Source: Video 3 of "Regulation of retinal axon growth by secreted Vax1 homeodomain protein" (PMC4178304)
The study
The authors ask how the homeodomain protein Vax1, made by cells along the optic pathway but not by retinal ganglion cells (RGCs), affects the growth of RGC axons. One test is to add purified, FITC-labelled, His-tagged Vax1 to cultured retina and film the axons.

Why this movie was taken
It is a companion recording with FITC-labelled 6X-His peptide (caption: 500 ng/ml), the tag without Vax1. Retinal explants from E13.5 mouse embryos were cultured for 24 h in collagen on poly-L-lysine and laminin, then filmed on an inverted microscope every 15 min. The main view is transmitted light (phase contrast in the paper). The lower-right box appears to be the FITC fluorescence inset, with the red arrowhead marking the area magnified there, as in the related figure. The related figure legend puts the addition at 180 min of recording; the label "+6X-His-FITC" is printed in the later frame. The clock, apparently h:min, runs from 00:00 to 14:15. Scale bar 50 µm.

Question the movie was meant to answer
How do the axons leaving the explant behave over time with this peptide in the medium, and is any FITC signal seen in them?

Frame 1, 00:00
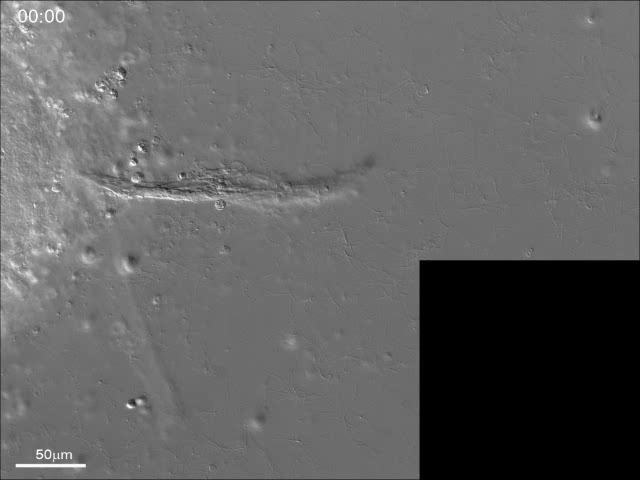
The retinal explant has already sent axons into the collagen: after 24 h in culture, one thick bundle reaches about 200 µm from the tissue edge. These are most likely RGC axons, since RGCs are the retina's only projection neurons and many are being born and extending axons at E13.5, though no marker here confirms it. Their cell bodies stay in the dense explant, which supplies membrane and cytoskeletal material along the shafts. At each tip a growth cone normally pulls forward by actin-driven protrusion and adhesion, here to laminin and collagen, while microtubules consolidate the shaft behind it.

The several strands running side by side show that the axons are fasciculated, probably through adhesion molecules such as L1 and NCAM. The far end blurs, so the bundle probably leaves the focal plane within the gel and individual growth cones cannot be resolved. A fainter, defocused process leaves the explant at a steep angle to it. Rounded cells near the edge are probably shed or dying retinal cells.

The experiment asks whether the His tag and fluorophore alone alter growth or enter axons, a control for Vax1 protein. The peptide has not yet been added and the FITC inset is dark, so this is the baseline; growth rate cannot be judged from one frame.

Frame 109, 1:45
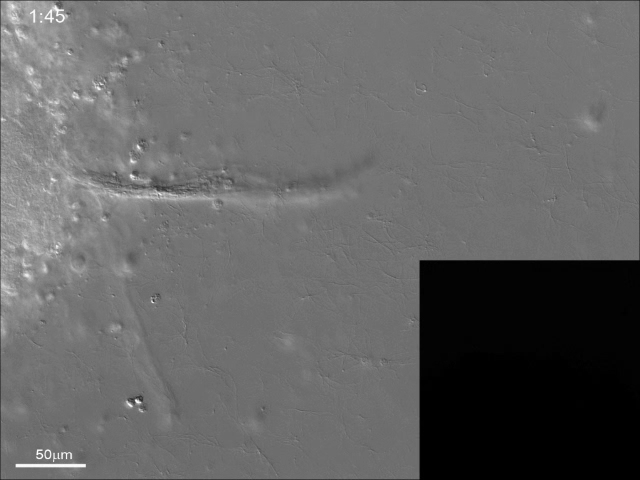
The axon bundle makes no measurable net advance in this first 1 h 45 min. Its visible far end stays about 200 µm from the explant, and the steeper, fainter process also ends about where it did. If the bundle grew out during the 24 h of culture, it averaged at least 8 µm/h, so steady growth at that pace would have added roughly 15 µm, enough to see here. Growth cones often alternate between advance and pause as actin protrusion and adhesion are balanced by retrograde flow, so these axons may be pausing. Alternatively, thin leading axons may be extending beyond the focal plane, unseen.

The shafts remain continuous and straight, without beading or retraction, so the axons show no obvious degeneration. The inner strands look less distinct, but the focus has shifted, so this does not establish tighter fasciculation.

FITC remains undetectable before peptide addition. This slow baseline matters: stalled growth later could not by itself be blamed on the tag.

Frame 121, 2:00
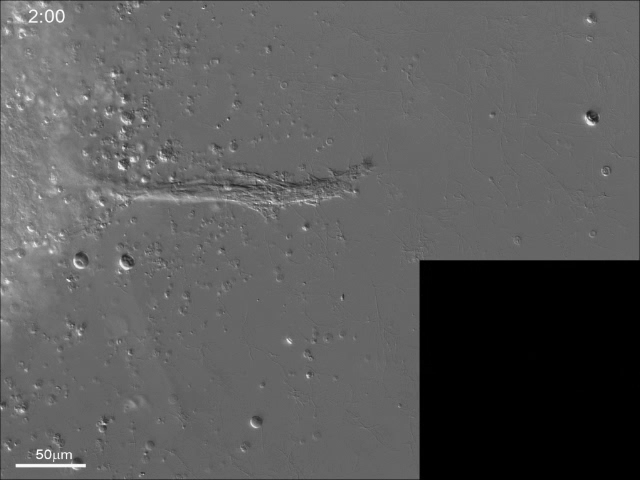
The axon bundle still makes no clear advance, but a change of focal depth now shows how it ends. The axons separate distally into a ragged, brush-like front about 200 µm from the explant, and some leave the lower side of the bundle sooner. The farthest axons end in a compact knot 6–7 µm wide, perhaps a growth cone or a few packed together. Staggered endings suggest that growth cones within one fascicle stop at different distances, as adhesion to collagen and laminin competes with adhesion to neighbouring axons. The splaying probably predates this interval and was simply out of focus.

No axons are visible beyond this front, which weakens my earlier idea that hidden leaders were still extending, although very fine ones could be missed. A pause fits better.

The many rounded cells do not indicate sudden death or migration: several sharpen exactly where blurred shadows lay at 1:45, so they were already at this depth. The steeper process fades to a faint band with the change of focus but still ends where it did, so it has not retracted. FITC remains undetectable, as expected before peptide addition.

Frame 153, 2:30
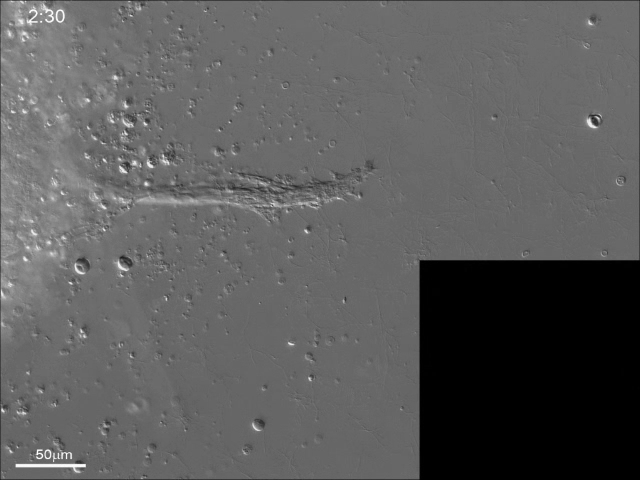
The axon bundle stays paused. Its ragged front holds its place relative to nearby stationary cells, and the slight displacement of the bundle is shared by the whole field, so it is stage drift, not growth. The growth cones may still be protruding and withdrawing filopodia, but they convert none of it into net advance, and the shafts behind them stay continuous without retracting.

Where the bundle leaves the explant, a thin curved margin now joins its lower side to the tissue edge more distinctly. Axons from neighbouring retina probably curve in here to join the fascicle, held taut by tension, but a small focus change could also have revealed it.

Fine lines beyond the front are fixed and variously oriented, so they are more likely collagen fibres than leading axons. Several small round bodies far from the explant shift by roughly 10 µm along differing paths, which fits loose cells or debris drifting passively, not migration. FITC remains undetectable, with peptide addition still about 30 min away.

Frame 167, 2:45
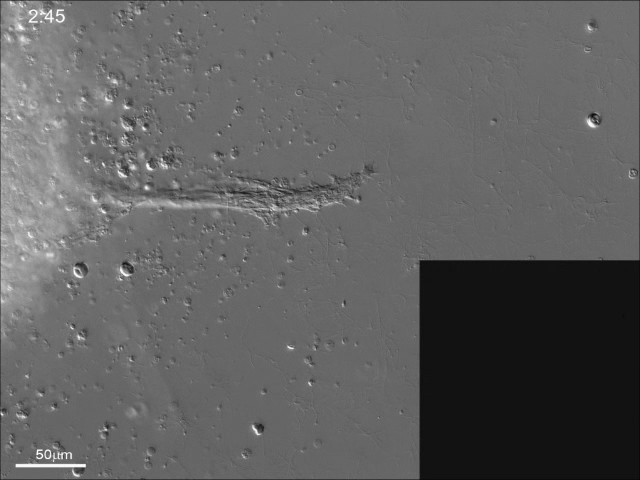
The axon bundle is still paused. Its ragged front, including the splayed lower tuft, keeps its place relative to nearby stationary cells, and the small common shift of the field is stage drift. Growth cones are therefore gaining no net ground, while continuous shafts and a stable front argue against collapse or retraction.

The FITC inset has gone from black to a faint, even grey with no axon or growth-cone outline. This is not evidence of uptake, because peptide held in axons should trace them against the background. Dilute peptide in the medium could give such a uniform veil, but addition is expected at 3:00 and no label is shown yet, so a changed exposure or display setting is at least as likely.

One isolated round cell below the bundle has become lobed, perhaps blebbing as it dies, though rotation or refocusing could look similar. Other loose bodies keep drifting by up to about 10 µm, consistent with passive movement.

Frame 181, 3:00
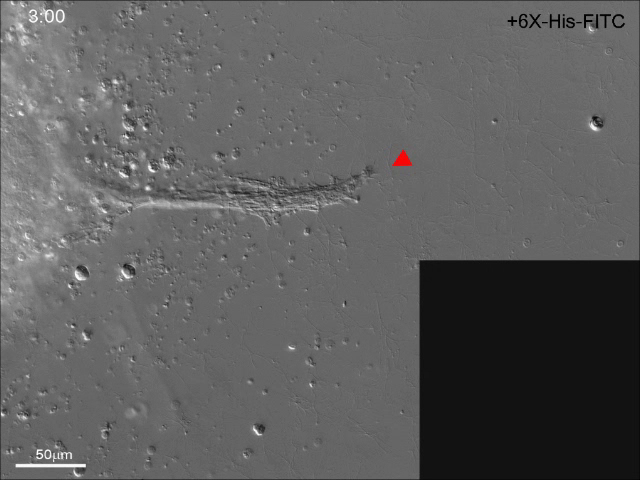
The axons now face the control peptide, and neither growth nor uptake has visibly responded. The +6X-His-FITC label appears, but the bundle's ragged front gains no ground: the whole field shifts by about 1 µm, so most of the front's small displacement is stage drift. Continuous shafts and the intact splayed tuft show no collapse or retraction. This frame probably falls too close to the addition to test a slower effect, since the peptide must still diffuse through the collagen.

The FITC inset, from the area near the bundle tip, keeps the same faint, even grey as at 2:45, with no axon outline. Because that grey preceded the label and did not rise, my earlier alternative of dilute peptide in the medium is now less likely than a display offset. Several other homeoproteins enter cells through the third helix of their homeodomain [PMC4230757], which this tag lacks, so little uptake is expected.

Some loose bodies have shifted by about 10 µm or more, perhaps stirred by the addition, though they were already drifting.

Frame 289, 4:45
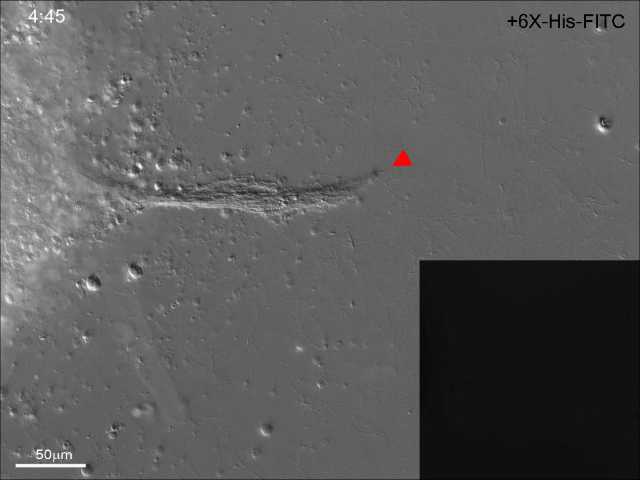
The axons gain no ground through 1 h 45 min in peptide, but their endings are not frozen. Stationary cells share the 5–6 µm drift of the bundle, where growth at 8 µm/h would have added about 14 µm. The lowest ending at the front draws back about 3 µm by 3:15, pushes forward 4–5 µm by 3:30 and slips back again, while collagen fibres beside it stay fixed. Protrusion and withdrawal thus seem to cancel, although refocusing alters the outline. Since the stall began before addition, the peptide cannot be its cause, although a bundle already paused is poorly suited to revealing inhibition.

Where the bundle's two roots meet at the explant, the junction creeps outward by several µm beyond drift. Root axons may be zippering together under adhesion and tension, or the tissue edge may be spreading, though refocusing contributes. Below the root, the larger of two round cells moves about 7 µm, mostly between 4:00 and 4:30, up to small bodies that stay put, so it may be motile.

The FITC inset shows no axon outline. It dims slightly after 3:15 instead of brightening, as peptide should not make it do, and its dark specks include one already present before addition. Its grey is more likely camera or optical background than label.

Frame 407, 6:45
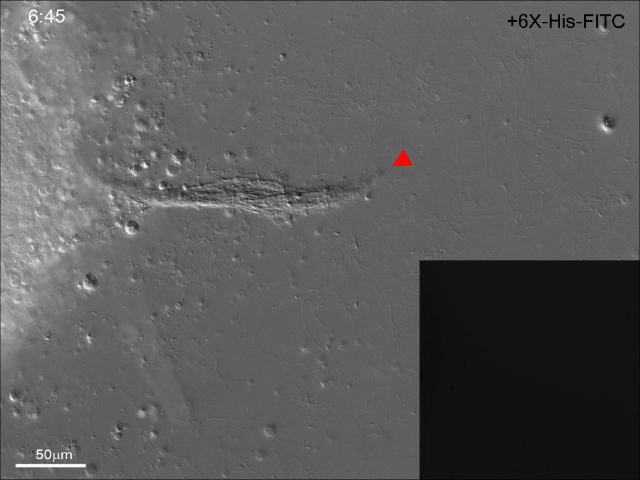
The axons remain paused after 3 h 45 min in peptide. The bundle shifts only about 3 µm, as do stationary cells, so net growth is near zero where 8 µm/h would have added about 16 µm. The shafts stay continuous without collapse. At the lowest ending of the front, a rounded body about 5 µm across comes into view by 5:45 and then holds still. It may be the swollen, inactive end of an axon, which would fit a stall, or a small cell lying against the front that refocusing has revealed.

The clearest event is beside the bundle root: a round cell jumps about 30 µm toward the explant between 5:00 and 5:15, then stays at the tissue edge. One fast hop without visible protrusions suggests a loose cell displaced by fluid and caught on axons or tissue, though crawling between frames is possible. Its neighbour later shifts about 5 µm toward the tissue.

The root junction now only follows the drift, so the zippering I suggested is not supported. Below it, the explant margin looks broader and smoother, probably slow tissue spreading with some refocusing. The FITC inset still outlines no axon, so uptake of the tag remains undetected.

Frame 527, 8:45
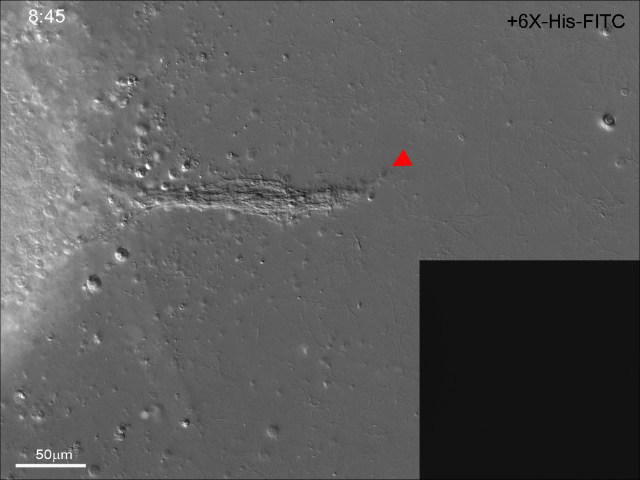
The axons remain paused after 5 h 45 min in peptide. The bundle tip moves about 3 µm, as do stationary cells nearby, so net growth is near zero where 8 µm/h would have added about 16 µm. The shafts and ragged front persist without retraction, and the steep process fades with focus. No FITC outlines an axon, so uptake remains undetected.

The active player is the round cell beside the bundle root. It leaves the root between 7:00 and 7:15, heads away from the bundle toward its large neighbour until 7:30, then turns aside to the explant margin by 8:00, a curved path of about 50 µm (30 µm net). It pauses, then doubles back about 15 µm between 8:30 and 8:45, while its neighbour follows only the drift. I read its earlier hop as a loose cell being caught; pauses and reversals beside a still neighbour now favour amoeboid crawling, though local fluid movement remains possible. It might be a microglial precursor or macrophage, since such cells are present in mouse retina and vitreous at this age [PMC11223341], but nothing here identifies it. The axons at the root stay in place as it leaves, so it was not holding the fascicle there.

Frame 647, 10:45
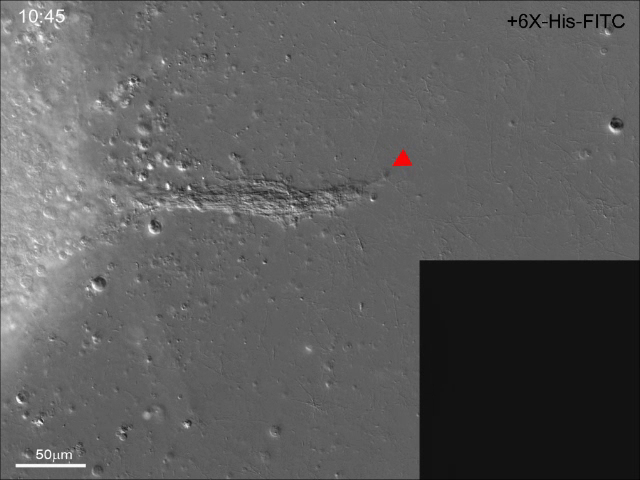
The axons remain paused after 7 h 45 min in peptide. The bundle tip moves about 2 µm, nearly all of it drift shared by stationary cells, and the shafts and splayed tuft persist without retraction. The bundle root looks hazier, but focus has changed there. No FITC outlines an axon, so uptake remains undetected.

The roaming round cell strengthens the crawling interpretation. It backs about 17 µm toward the explant by 9:00, pauses, and heads outward after 9:15, with its fastest step, about 30 µm, between 9:45 and 10:00 (roughly 2 µm/min). It then turns back about 20 µm to the bundle root by 10:15 and stays. That speed is within the amoeboid range known from other cells, in which actomyosin contraction drives movement with weak adhesion. Its large neighbour shifts only about 4 µm, arguing against shared flow, though no protrusions are resolved. The reversals suggest wandering rather than attraction to the axons, whose front does not respond when it returns.

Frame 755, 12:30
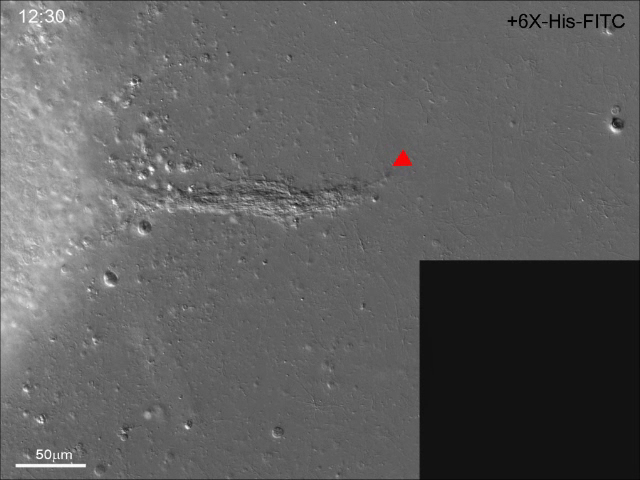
The axons remain paused after 9 h 30 min in peptide. The bundle tip moves about 1–2 µm, as do nearby stationary cells, where 8 µm/h would have added about 14 µm. The shafts and tuft persist without retraction, though softer focus hides detail at the root, and no FITC outlines an axon.

The two round cells by the explant hold almost still until 12:00, apart from shuffling of 3–4 µm by the root cell, then move in opposite directions. The large neighbour shifts about 9 µm outward between 12:00 and 12:30, leaving behind small bodies that had lain beside it, and its outline becomes less round. The root cell steps about 10 µm toward the tissue between 12:15 and 12:30. A single fluid current would hardly separate them this way, so both are probably motile, although a local pull from matrix or tissue could also shift them. The neighbour's renewed movement means its long stillness was a pause, not proof that it was a fixed bystander. Neither cell's movement changes the axon front.

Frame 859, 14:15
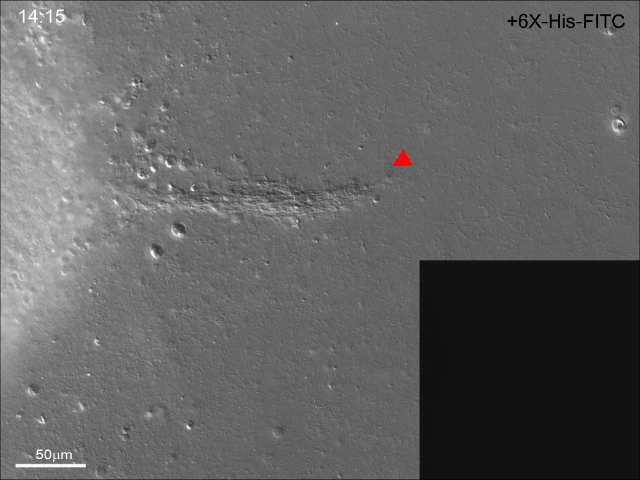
The axons stay paused to the end, after 11 h 15 min in peptide: the ragged front moves no more than the roughly 1 µm drift of its stationary neighbours, and the shafts persist without retraction. No FITC outlines an axon. A bundle stalled before addition cannot test inhibition, but it could have revealed stimulation, and the tag neither restarts growth nor visibly enters these axons.

Both round cells now clearly travel. The root cell moves about 37 µm outward by 12:45, then nearly stops. Its neighbour first backs about 6 µm, then covers about 36 µm by 13:00 (roughly 2.4 µm/min) and slows as it reaches the root cell. They touch or nearly touch at 13:30, then separate to about 22 µm by 14:15, though which is which after contact is uncertain. Staggered, independent moves past stationary debris make the local pull I allowed at 12:30 unlikely and favour amoeboid crawling. The meeting may be chance or mutual attraction; the axons do not respond.

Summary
Retinal neurons, probably RGCs, keep their cell bodies in the explant and send out axons that adhere to one another as a fascicle. Growth cones normally extend such axons by coupling actin flow to laminin and collagen, while microtubules consolidate the shaft. Here the fascicle had already reached about 200 µm at 00:00 and never measurably advanced. A focus change at 2:00 showed axons ending at different distances in a ragged, brush-like front. The peptide label appeared at 3:00. Through 14:15 the front shifted about as much as nearby stationary cells, by roughly 15 µm of stage drift after 2:00, while the shafts stayed continuous without obvious retraction. One ending moved back and forth by 3–5 µm between 3:00 and 3:45, and a rounded body at its place then held still from 5:45. FITC never outlined an axon. The livelier players were two round cells beside the explant. The larger moved about 7 µm by 4:30. The other hopped at 5:00–5:15 and roamed from 7:00 to 10:15; both travelled after 12:00, met around 13:15–13:30 and separated again. Their independent paths favour amoeboid crawling, and the axons showed no response to them.

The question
The movie answers partly. With peptide present, the axons neither advanced nor collapsed, and no FITC signal was visible in them (4:45, 8:45 and 14:15). The front was already stalled from 00:00 to 2:45, so the peptide did not cause the stall. It shows that the peptide did not visibly restart growth or damage axons over 11 h 15 min. It cannot exclude inhibition of growing axons, because these were not growing. The inset's grey appeared at 2:45, before the label, and then dipped rather than rose, so it does not report peptide, and neither delivery nor detection sensitivity is confirmed within this movie. The companion films help. In the Vax1 film, FITC traces an axon from 3:15 and axons lengthen by more than 100 µm after addition. In the 100 ng/ml tag film, axons stay put and FITC shows only scattered specks. The tag alone therefore reproduces neither effect, but one Vax1-film bundle was already advancing about 10 µm/h before protein, so the cultures were not matched. This is one bundle, with growth cones barely resolved, and faint uptake could be missed.

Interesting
1. Two round cells wander, reverse and briefly meet at up to about 2.4 µm/min. They could be macrophages or microglial precursors, which occupy mouse retina and vitreous at this age [PMC11223341]. I am fairly confident they are motile but unsure of their identity. Imaging explants from Cx3cr1-GFP embryos, or staining for Iba1 afterwards, and filming every 30 s would test this.

2. The whole fascicle stalls for over 14 h without obvious retraction, so its adhesion and cytoskeleton outlast its advance. Missing trophic or cAMP signals, or poor health of this culture, could explain this. Imaging stress alone is less likely, because axons in the Vax1 film grew while filmed at the same interval. I am confident of the stall but not its cause. Adding Vax1, or BDNF with forskolin, to bundles already shown to be stalled, comparing unfilmed explants, and imaging actin and microtubules in growth cones would separate these explanations.

3. The explant margin below the bundle looks broader and smoother by 8:45, perhaps because neuroepithelial cells or young glia spread on laminin. Confidence is low, since focus changes. Z-stacks with a membrane label and an actomyosin inhibitor would test it.

